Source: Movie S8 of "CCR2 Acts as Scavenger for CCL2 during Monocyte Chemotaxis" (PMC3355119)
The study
The authors film freshly isolated human blood monocytes exposed to a fluorescent version of the chemokine CCL2, delivered from a micropipette, to follow how the cells and their own, unlabelled CCL2 receptor (CCR2) behave in a chemokine gradient.

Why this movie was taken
It is the pertussis toxin test. The monocytes were pretreated with 2 µg/ml Bordetella pertussis toxin for 2 h, which blocks signalling through Gi proteins, to which chemokine receptors couple. The cells lie on poly-lysine-coated glass overlaid with thin Matrigel, at 37°C. The micropipette dispenses 100 nM CCL2-mCherry at constant pressure. Single panel: grey is the transmitted-light (DIC) image; red is mCherry fluorescence, reporting the tagged chemokine, not the receptor. Confocal microscope, 63× objective. The caption says a frame every 5 s; the printed clock (mm:ss), 00:00 to 17:16 over 260 frames, suggests about 4 s. No scale bar.

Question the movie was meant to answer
With Gi signalling blocked, how do monocytes behave in shape, movement and handling of the fluorescent chemokine when its source is nearby?

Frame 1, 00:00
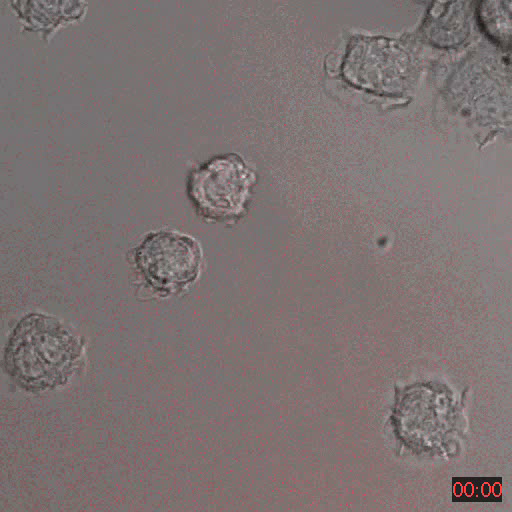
These are human blood monocytes, cells that leave the circulation by following CCL2. Normally CCL2 binds CCR2, a seven-helix receptor coupled to Gi. The released Gβγ subunits drive PI3K, Rac and calcium signals that build actin at a front, while myosin contracts the rear. Separately, phosphorylated CCR2 can recruit arrestin and carry its ligand into endosomes, so the cell also removes chemokine from its surroundings. Pertussis toxin ADP-ribosylates Gαi and uncouples it from the receptor, but leaves the CCL2-binding site intact. The experiment can therefore ask which responses need Gi: polarising, crawling, or capturing and internalising CCL2-mCherry.

At the start the isolated monocytes are unpolarised. Each is roughly round, with short folds and ruffles around much of its margin and no dominant front or tail. These ruffles suggest that the actin cortex can still make protrusions despite the toxin, though one frame cannot show whether they are moving. Near the cell cluster, one monocyte is more angular and a neighbour looks flatter, probably reflecting adhesion and contact. No cell has yet concentrated CCL2-mCherry into a rim or puncta; the faint speckle lies over cells and medium alike and is close to detector noise, so no gradient direction can be read yet.

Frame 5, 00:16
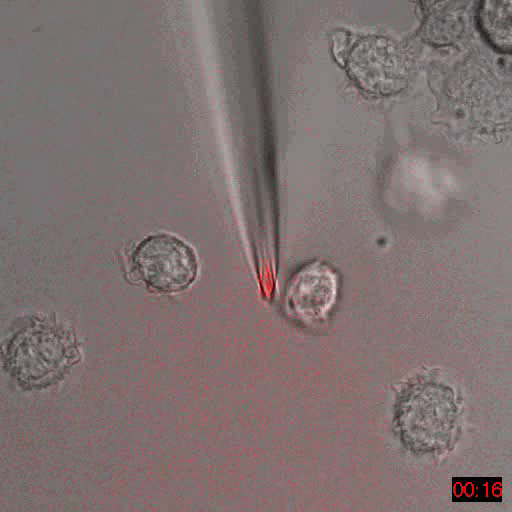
The toxin-treated monocytes are actively ruffling, which settles the question left open earlier. Before the pipette is visible, folds already appear, move and vanish on several cells within seconds. The angular monocyte beside the cluster withdraws the sheet along its lower edge, rounds up and raises a fold on the side away from the cluster, so its angular shape was transient rather than set by adhesion and contact. Actin turnover therefore continues without a nearby CCL2 source, driven by inputs that do not need Gi. Adhesion is one candidate; the toxin itself is another, because in other cells its binding subunits activate Rac without ADP-ribosylating Gi (PMC3202852).

One monocyte slides about a third of its diameter in the first 12 s, so it is barely attached even before the pipette comes. Between 00:12 and 00:16 the pipette arrives, with CCL2-mCherry concentrated in its tip. A monocyte now lies beside the tip, probably this loose one. A shift of about two cell diameters in 4 s is far too fast for crawling, so the pipette or its flow most likely pushed it. The blurred body above the focal plane may be another dislodged cell. No monocyte yet shows a chemokine rim or puncta.

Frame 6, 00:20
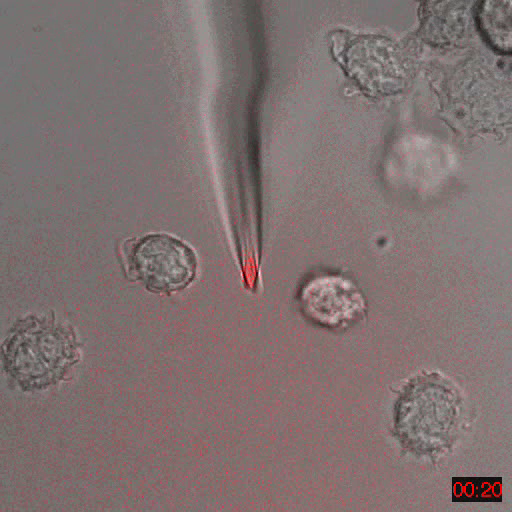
The monocyte beside the tip is being carried passively and is not responding to CCL2. It shifts about a third of a cell diameter away from the source in 4 s and its long axis turns, as if it rolled. That is several times faster than leukocytes usually crawl, and it shows no leading front. The pipette moves the opposite way, so it is not pushing by contact now; its outflow or stirred medium probably carries the cell, which is still weakly attached. The blurred body also drifts, toward the cluster, and sharpens slightly, as expected of a loose cell settling.

The anchored monocytes hold position and keep ruffling. The one on the other side of the pipette spreads its fold into a broader sheet on the side facing away from the tip, so this protrusion is not aimed at CCL2. A faint CCL2-mCherry haze seems denser near and beyond the tip, probably the start of a plume, but no cell has a rim or puncta. Seconds of exposure are too short to judge uptake.

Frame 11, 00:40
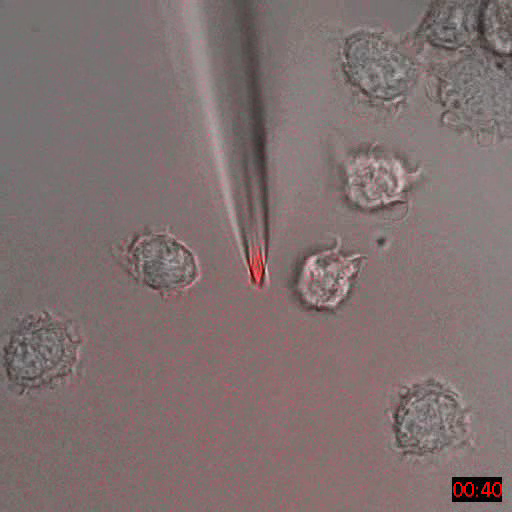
The toxin-treated monocytes keep remodelling their surfaces, but none turns this into a lasting front toward CCL2. The anchored cell across the pipette loses its broad outward fold and becomes more oval, with short ruffles around it; the monocyte beside the cluster likewise withdraws its large fold. Both folds lasted only seconds, as expected if actin assembly continues but nothing stabilises it at one site. Loss of Gi input could explain this, though the exposure is still brief.

The blurred body was indeed a loose monocyte: it sinks into focus by about 00:32, then holds position while waving thin folds, so it has probably begun to adhere. The cell beside the tip keeps turning and shifting back and forth, ending with two projections facing away from the source. Because it also swings back toward the tip, steady outflow alone no longer explains its motion; a weak tether in disturbed medium fits better.

The CCL2-mCherry haze persists, with no convincing rim or puncta on any cell.

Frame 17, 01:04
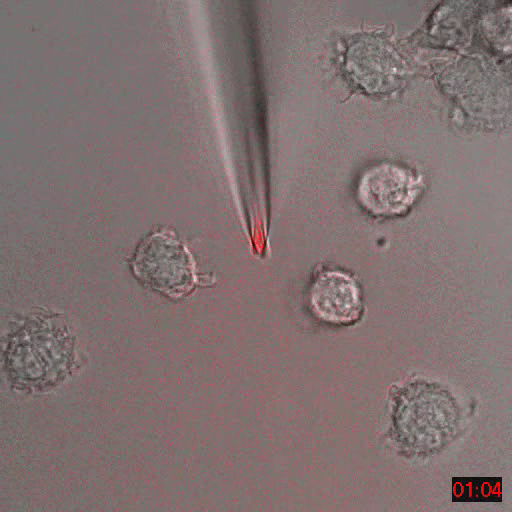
The monocyte across the pipette now extends its first clear protrusion toward the CCL2 source: a thin fold appears on the tip-facing side at about 00:52 and lengthens into a looped finger by 01:04. Gi-blocked cells can therefore still protrude on that side. However, the cell body does not follow, and its earlier outward fold makes random ruffling as plausible as sensing through residual or Gi-independent signalling. The other anchored monocytes keep short ruffles around their margins, without a dominant front.

The two loosely attached monocytes jump together between 00:40 and 00:44, so the medium or pipette outflow probably moved them. The formerly sinking cell shifts about a third of a diameter, so its adhesion was weaker than I suggested. Both then largely hold position and become rounder and smoother, with small folds remaining; they stay unpolarised.

The pipette backs away only at 01:04. No cell shows a convincing CCL2-mCherry rim or puncta; the pale edges are mainly DIC contrast.

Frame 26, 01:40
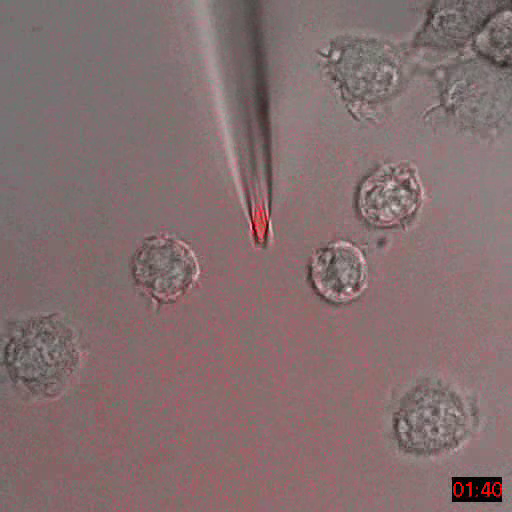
The Gi-blocked monocytes still cannot keep a front. Across the pipette, the finger that faced the tip curls into a loop and is absorbed between about 01:28 and 01:36; by 01:40 the cell is nearly circular, with a small fold on its lower margin. This favours transient ruffling over sustained CCL2-guided protrusion. The monocyte beside the cluster is more active, extending long folds from its free side, partly toward the source, but its body makes no clear advance.

The monocyte beside the tip briefly shows a blurred sheet, then rounds up while drifting about 0.4 of a diameter alongside the pipette. It leads with no protrusion and barely nears the tip, so rolling or settling is likelier than crawling. Its loose neighbour shifts slightly the opposite way, so uniform flow does not explain both.

CCL2-mCherry haze rises around 01:40, but the focal plane shifts in the same seconds, so this need not mean that more chemokine has reached the cells. Rims on the nearest cells look faintly richer in signal, but early surface binding remains unproven against DIC contrast and noise; no internal puncta are evident.

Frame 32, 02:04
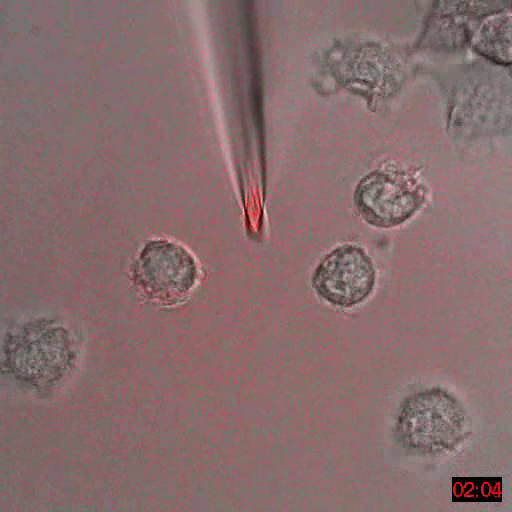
The two Gi-blocked monocytes flanking the pipette now gather their ruffles on the sides away from the tip. The cell across the pipette builds a fringe of folds along its lower margin from about 01:52. The formerly sinking cell bunches folds on its far upper side and smooths the tip-facing edge. This is an asymmetry, but not a CCL2-directed front: neither body travels. The folds could be a misplaced front or membrane collecting at a rear-like pole.

The monocyte nearest the tip pushes out a short, blunt point roughly toward the source side by 01:44, then largely rounds up by 02:04, another protrusion that is not sustained. Beside the cluster, folds partly give way to rounded bulges, possibly pressure-driven blebs or looped sheets, although these lie out of focus as the plane lifts toward the upper parts of the cells.

CCL2-mCherry haze now spreads more evenly around the cells, again with the focus changing. Signal looks richer along the gathered folds of the two asymmetric cells. That is compatible with surface binding, which the toxin should spare, though stacked membrane could produce it. No internal puncta are clear.

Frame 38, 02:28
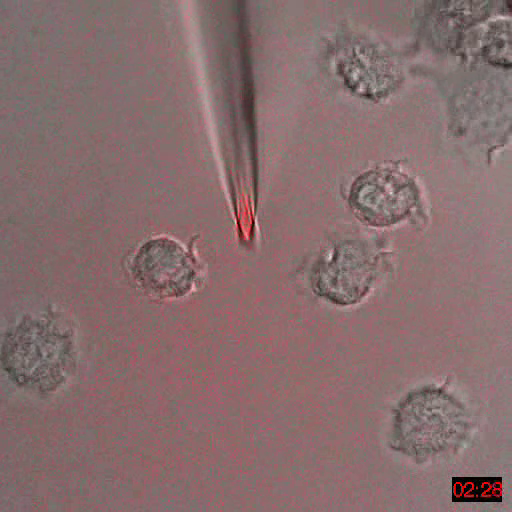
The toxin-treated monocytes lose the asymmetry I noted earlier, so neither a misplaced front nor a stable rear-like pole fits well. Across the pipette, the fringe of folds on the lower margin shrinks by about 02:20. From 02:24 a thin, curved projection rises on the tip-facing side, yet the body stays in place. The formerly sinking cell's bunched folds thin into scattered fingers, and a thin veil appears toward the tip.

The monocyte nearest the tip reawakens: smooth at 02:04, it roughens by 02:16 and then throws up sheets and a finger, mostly toward its neighbour rather than the source; its upper surface is partly out of focus. Beside the cluster, the bulges give way to short ruffles. Actin assembly evidently still starts at many sites, but none wins; lost Gi-driven Gβγ signalling is a probable reason.

The haze drops and returns within seconds around 02:20 as the plane shifts, so it does not measure supply here. Rim signal weakens where the folds disappear, so stacked membrane probably accounted for part of the earlier enrichment. The formerly sinking cell may show its first faint CCL2-mCherry spots at 02:28; no other internal puncta are clear.

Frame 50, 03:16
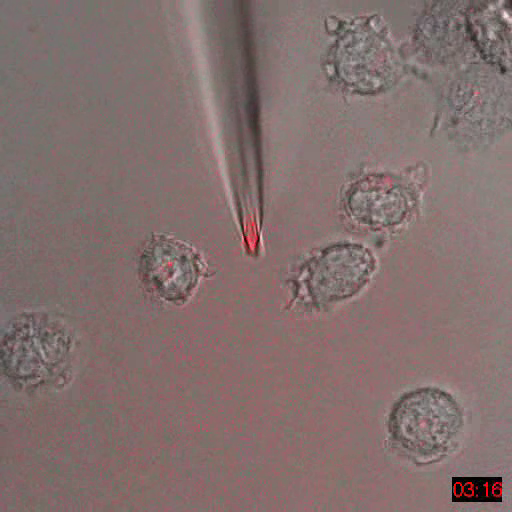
Uptake of CCL2-mCherry now seems to have begun despite the Gi block. Small bright spots become clear in the formerly sinking cell from about 02:32, in the monocyte across the pipette from about 02:40 to 02:56, and by about 03:08 in the distant cell below. The brightest lies well inside the outline of the cell across the pipette, and fainter spots mark a cluster cell. The plane is refocusing meanwhile, which could hide the exact start, but equally sharp images before 01:36 held no spots, so they are new. They probably are early endosomes carrying CCR2-bound chemokine, a route that need not require Gi; fluid gulped by ruffles, or clumps on the upper surface, could look similar. The rim on the cell across the pipette dims meanwhile, but so does the surrounding haze, so transfer inward is not proven.

The monocyte nearest the tip also becomes oval, gathering folds and fingers from about 02:44 at the end facing below the tip and smoothing its opposite end. This tempers my "none wins": one front lasts about 30 s, yet the body barely advances. The distant cell stretches away from the source, then rounds up by 03:16.

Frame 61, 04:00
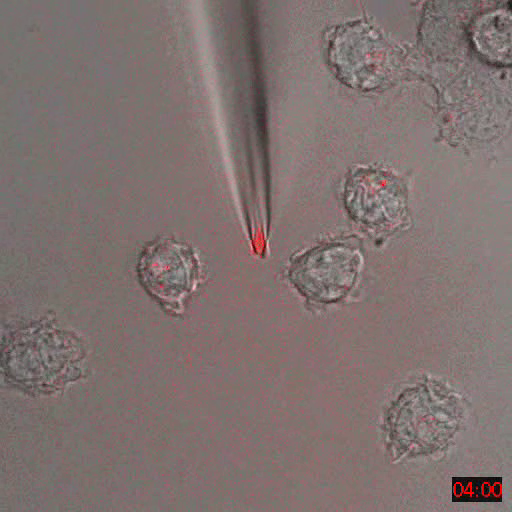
The Gi-blocked monocytes keep accumulating CCL2-mCherry, which strengthens the case for uptake. Bright spots persist and multiply inside the outlines of the cell across the pipette and the formerly sinking cell, while surface folds come and go within seconds, so stacked membrane explains them poorly. Spots also persist in the monocyte beside the cluster. They are probably endosomes filled by CCR2 internalisation, though fluid uptake by ruffles remains possible. The cell nearest the tip shows no clear spots, so proximity alone does not set uptake; receptor level or focal plane may differ.

That same cell swings its protrusion round toward the source: its lower folds give way by 03:36 to a rounded lobe facing the tip, which is absorbed by about 03:52. The front edge gains no lasting ground while the opposite end draws in, so this is rounding up more than crawling. Across the pipette, loops rise on both the tip-facing side and the lower margin, then shrink. The distant cell, smooth at 03:16, ruffles all around by 04:00. Protrusion and probable uptake therefore continue without productive migration.

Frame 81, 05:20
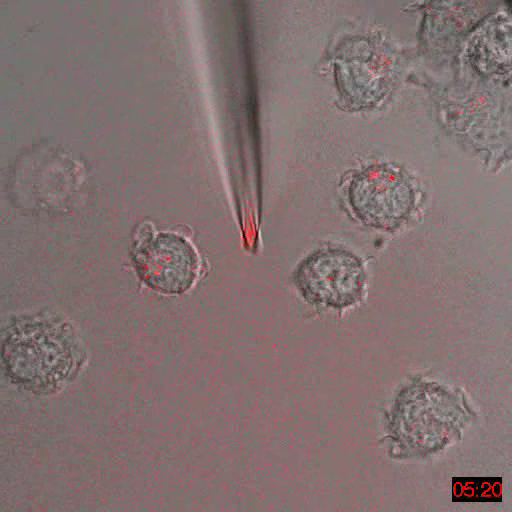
The Gi-blocked monocytes now probably concentrate CCL2-mCherry into larger endosomal clusters. Spots in the formerly sinking cell brighten and regroup without scattering, and several more show in the cell across the pipette and the one beside the cluster; fainter ones mark other cluster cells and the distant monocyte. Even the cell nearest the tip, earlier without spots, shows faint central ones from about 05:08. Most spots lie centrally or away from the source, which suggests inward transport, perhaps toward the centrosome, more than local trapping at a tip-facing front.

The cell beside the cluster again protrudes without travelling. From about 04:28 it extends a sheet and point roughly toward the source side, then rounds up by 05:20; its centre ends only about a tenth of a diameter nearer, mostly because the outline fills out. The cell nearest the tip also holds a source-side point until about 04:40, then retracts it without advancing. A blurred cell entering above focus is probably carried passively.

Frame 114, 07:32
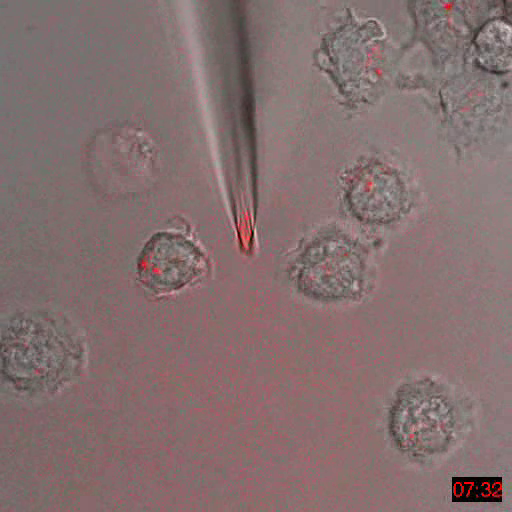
The Gi-blocked monocytes all now hold CCL2-mCherry spots, including the one nearest the tip, which shows several across its body from about 07:00 to 07:30. Its earlier lack of bright spots was therefore not a failure to take up ligand. Across the pipette, several spots give way to two bright ones near the margin away from the tip by 07:32. In the formerly sinking cell, spots lie near the upper margin around 06:24–06:48, then fewer remain, closer to the centre. Clustering or fusion of endosomes could do this, but the focal plane shifts over the same minute, as labelled spots enter view in one cell and leave it in others, so a new slice through each cell is the simpler reading. The off-centre positions still weaken my suggestion of simple inward transport.

The monocyte nearest the tip changes most in shape: from about 06:04 it roughens, spreads and becomes angular, with points toward and away from the source, then is more compact by 07:32. It spreads more than it crawls. Beside the cluster, long curled folds extend from the source-facing side around 07:12, while spots stay opposite; the body shifts only slightly.

The out-of-focus cell moves toward the pipette until about 07:12, then back by a third of a diameter, which supports passive drift. The haze brightens by 07:32 along with the focus shift, and no cell holds a front toward it.

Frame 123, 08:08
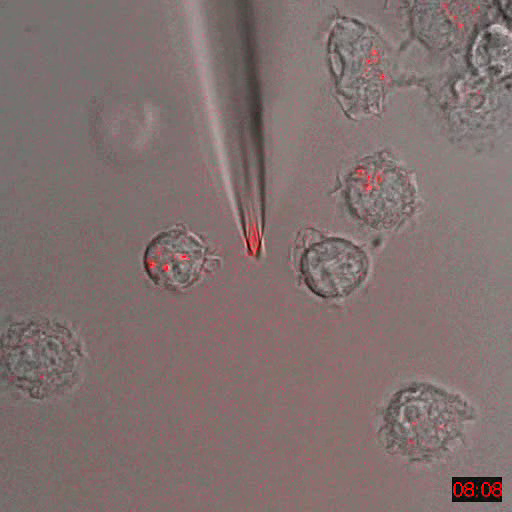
Both Gi-blocked monocytes flanking the source now raise folds on their tip-facing sides, but neither turns them into a lasting crawling front. The one nearest the tip loses its angular outline after about 07:44 and becomes a smooth sphere. Its remaining large loops arch from the source side by 07:56 and persist at 08:08, while the body draws in without advancing. Across the pipette, an arc and then a finger form facing the tip, and that cell's centre shifts about a tenth of a diameter the same way. This may be weak bias through residual or Gi-independent signalling, or chance ruffling. The distant cell meanwhile points away from the source.

CCL2-mCherry spots reappear in number: two marginal spots become several across the cell opposite, one now on the tip-facing half, and the formerly sinking cell gains a cluster. The nearest cell's spots disappear over the same seconds. Opposite changes in neighbouring cells as the focus returns mean that the plane is sampling different depths, so neither fresh uptake nor loss of ligand is shown, and the falling haze cannot be read as falling supply. The spots themselves persist as concentrated ligand. Beside the cluster, the cell elongates and its curled folds flatten, with spots still opposite the source.

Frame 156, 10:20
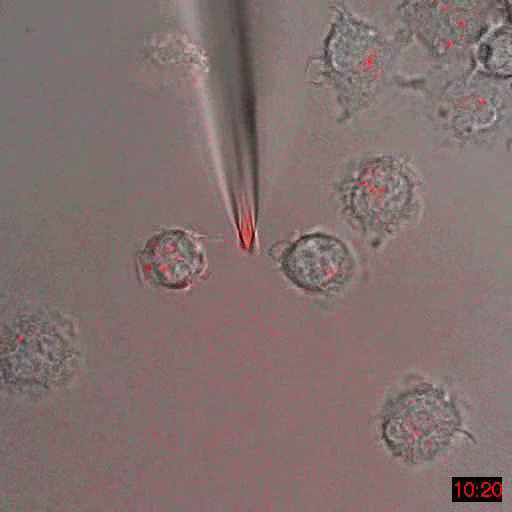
The Gi-blocked monocyte nearest the tip now makes its strongest source-directed move, so "no advance" no longer holds for it. Loops rise on its tip-facing side by 08:52, and by 09:36 it has spread and shifted about a fifth of a diameter toward the tip. It sharpens into a tip-facing point by 10:00, then rounds to an oval with a small loop there, losing some ground. The cell across the pipette, which had been edging closer, stops near 08:52–09:36 and then slips back slightly. Residual or Gi-independent signalling could bias such moves, but the nearest cell has been loosely attached, so drift or chance spreading remains possible.

From 09:36 the nearest cell again carries a clear CCL2-mCherry spot, now opposite the source and probably an endosome. In the formerly sinking cell, spots peak around 08:52–09:36, then become fewer and fainter as the focus shifts and the haze brightens, so they may simply have left the plane. Across the pipette a pale round ring, about a quarter of the cell wide and unlabelled, sits beside the spots until about 09:52. It may be a vacuole or a nuclear lobe; if it is a fluid-filled vacuole, its lack of concentrated ligand would favour receptor capture over gulped fluid.

Beside the cluster, the cell becomes angular, with opposed points and source-side loops, but its body stays.

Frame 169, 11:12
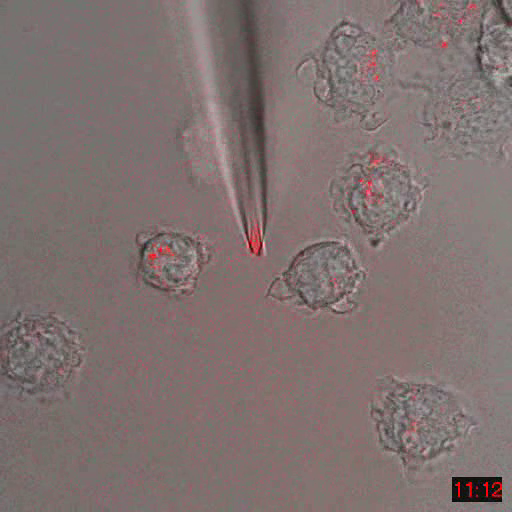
The Gi-blocked monocyte nearest the tip does not consolidate its advance, which weakens the case for guided crawling. Its tip-facing loop is gone by 10:36. Folds then move to the lower margin and the side away from the source, and by 11:12 one large loop points below the tip and another lies opposite. Meanwhile the body slips about a tenth to a fifth of a diameter away from the source, giving back much of what it gained, although the tip itself edges closer. Actin evidently still builds protrusions quickly, but they compete instead of one becoming dominant.

In the formerly sinking cell, CCL2-mCherry spots return, with a central group and another at the upper margin. They come back as the focus does, so the earlier fading was not lasting ligand loss, and the rise need not mean new uptake. Across the pipette, spots gather in the half away from the source.

Beside the cluster, the cell loses its sharp points and raises curled loops without travelling. The out-of-focus cell moves over a diameter along the shaft toward the tip, but it lies above the adherent cells and blurs further, so passive drift is likelier than chemotaxis.

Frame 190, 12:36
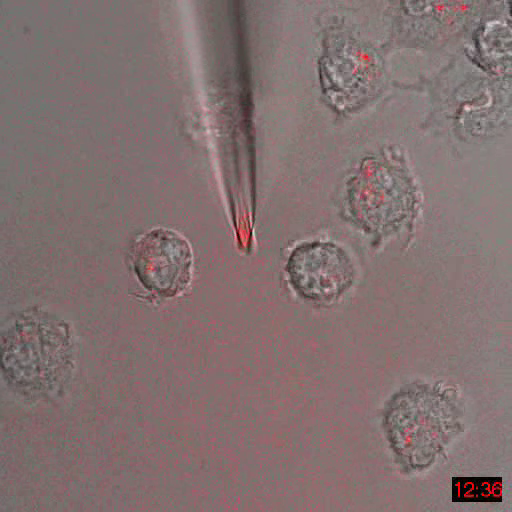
The Gi-blocked monocytes again turn protrusion into rounding rather than travel. The one nearest the tip gathers its loops on the source-facing side and swells them into a broad, thin veil by 11:52. It then resorbs this and is almost spherical by 12:36; it regains about a tenth of a diameter but gets no closer than it had been at 10:00. The cell across the pipette stretches along the direction of the shaft and backs away from the tip by about the same amount, so the two cells do not respond together to the source. Beside the cluster, the cell withdraws its curled loops from about 11:40 and compacts in place. Cortical actomyosin contraction through Rho, which need not depend on Gi, probably drives this.

A flat cluster monocyte raises a ridge across its upper surface by 12:24, which curls by 12:36. This looks like a dorsal ruffle. CCL2-mCherry signal lines it, perhaps bound to stacked membrane; if it closed, it could engulf fluid, keeping that uptake route open, but no closure is visible.

Across the pipette, grouped spots persist until about 12:24, then mostly dim to one as the focus shifts and the haze brightens, so they have probably left the plane. The out-of-focus cell drifts back up the shaft and then rests over it, again fitting passive movement.

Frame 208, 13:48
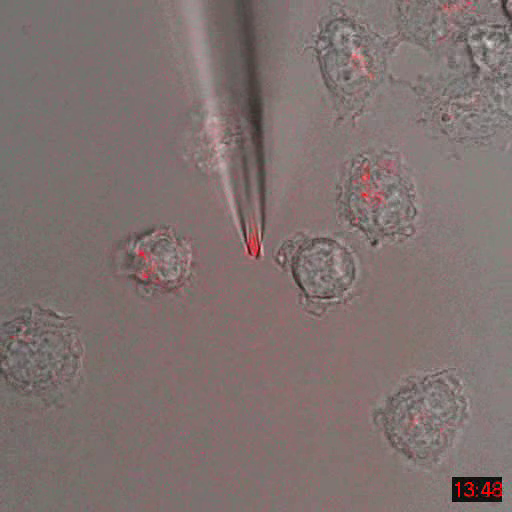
The Gi-blocked monocytes switch from rounding back to protruding, but the protrusions still rove instead of setting a front. The monocyte nearest the tip stays nearly spherical while fine spikes and loops appear on its upper side around 13:00, shift to its lower margin by 13:24, and are joined by a large tip-facing loop at 13:48. The tip itself has moved closer; the body gains no ground.

Beside the cluster, compaction reverses: the cell turns angular, shows a round bulge (a bleb or looped fold) from about 13:00 to 13:28, then flattens with fine projections at both ends.

CCL2-mCherry spots strengthen across the pipette, mostly away from the source under a blurred veil, and in the formerly sinking cell, as the focus returns and the haze dims. They are therefore ligand already held by the cells coming back into the plane, not evidence of a new burst of uptake. The cluster cell's dorsal ridge and its signal shrink by about 13:16, leaving a thin line, which supports membrane-associated ligand. The small dark ring near that cell's edge was already there at 00:00, before any chemokine arrived. It is a pre-existing granule, sometimes edged with signal, and not a new macropinosome.

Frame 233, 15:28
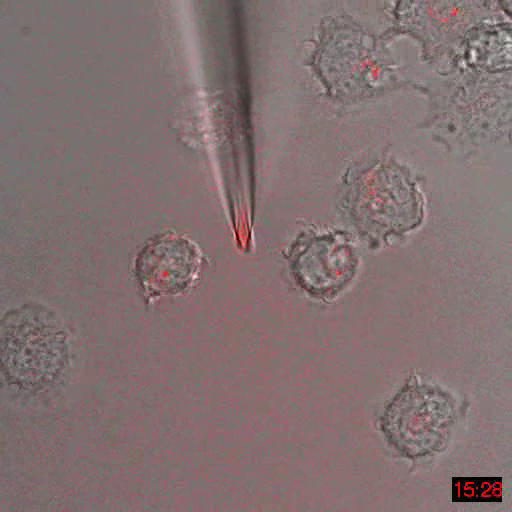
The Gi-blocked monocytes still make protrusions facing CCL2 but do not hold them. The one nearest the tip draws its tip-facing loop into a blunt point by 14:04, which gives it a lemon shape, then loses it and is round again by 14:40 without gaining ground. Across the pipette, a tip-facing loop at 14:20 becomes a point and then a fine spike by 14:56. That cell is round by 15:28, about a tenth of a diameter nearer the tip. The formerly sinking cell instead ends with a broad fold on the side away from the source.

The monocyte nearest the tip now shows CCL2-mCherry around a rounded profile and in a bright spot by 15:28, after weak signal at 15:12. This could be a large endosome or macropinosome, or a curled surface ruffle. Spots gather into a compact group beside the cluster, opposite the source, as that cell spreads. Across the pipette and in the formerly sinking cell, spots dim toward the end. The nearest cell gains signal in the same half minute in which these two lose it, with the focus shifting and the haze brightening, so the plane has most likely moved to a different depth rather than ligand being lost.

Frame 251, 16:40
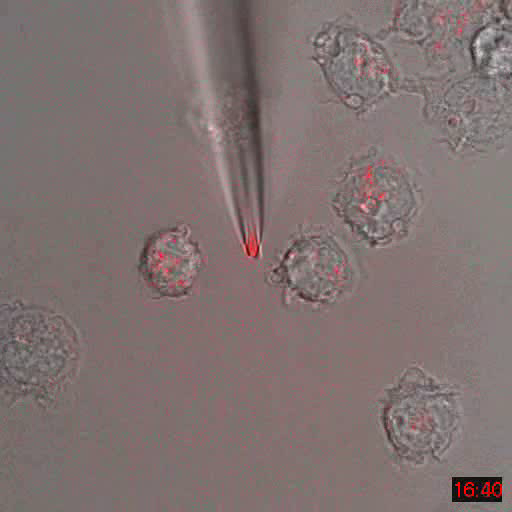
The Gi-blocked monocytes show their CCL2-mCherry spots again as the focus returns, so the dimming at 15:28 was not lasting ligand loss. Across the pipette, one bright spot becomes several by 16:04–16:28, then spots scatter through the cell by 16:40. The formerly sinking cell regains a central chain of spots. These are probably endosomes delivered earlier; further clustering or uptake may add to them, but a change of plane would give the same recovery.

In the monocyte nearest the tip, the labelled rounded profile breaks up by 15:52, favouring a curled ruffle or short-lived vesicle over a stable large endosome. That cell ends with a looped knob facing the source and a shift of less than a tenth of a diameter that way, while the tip also moves closer; this is too little to establish guided crawling.

Elsewhere protrusions still rove: the distant cell's folds end as a broad arc on its upper side. Beside the cluster, the cell elongates between curled folds and a round bulge, without clearly travelling; the folds close up into an unlabelled ring at the edge away from the cluster. The dark granule in the flat cluster cell again carries a faint rim of signal, but it was present from the start, so it does not show fluid uptake.

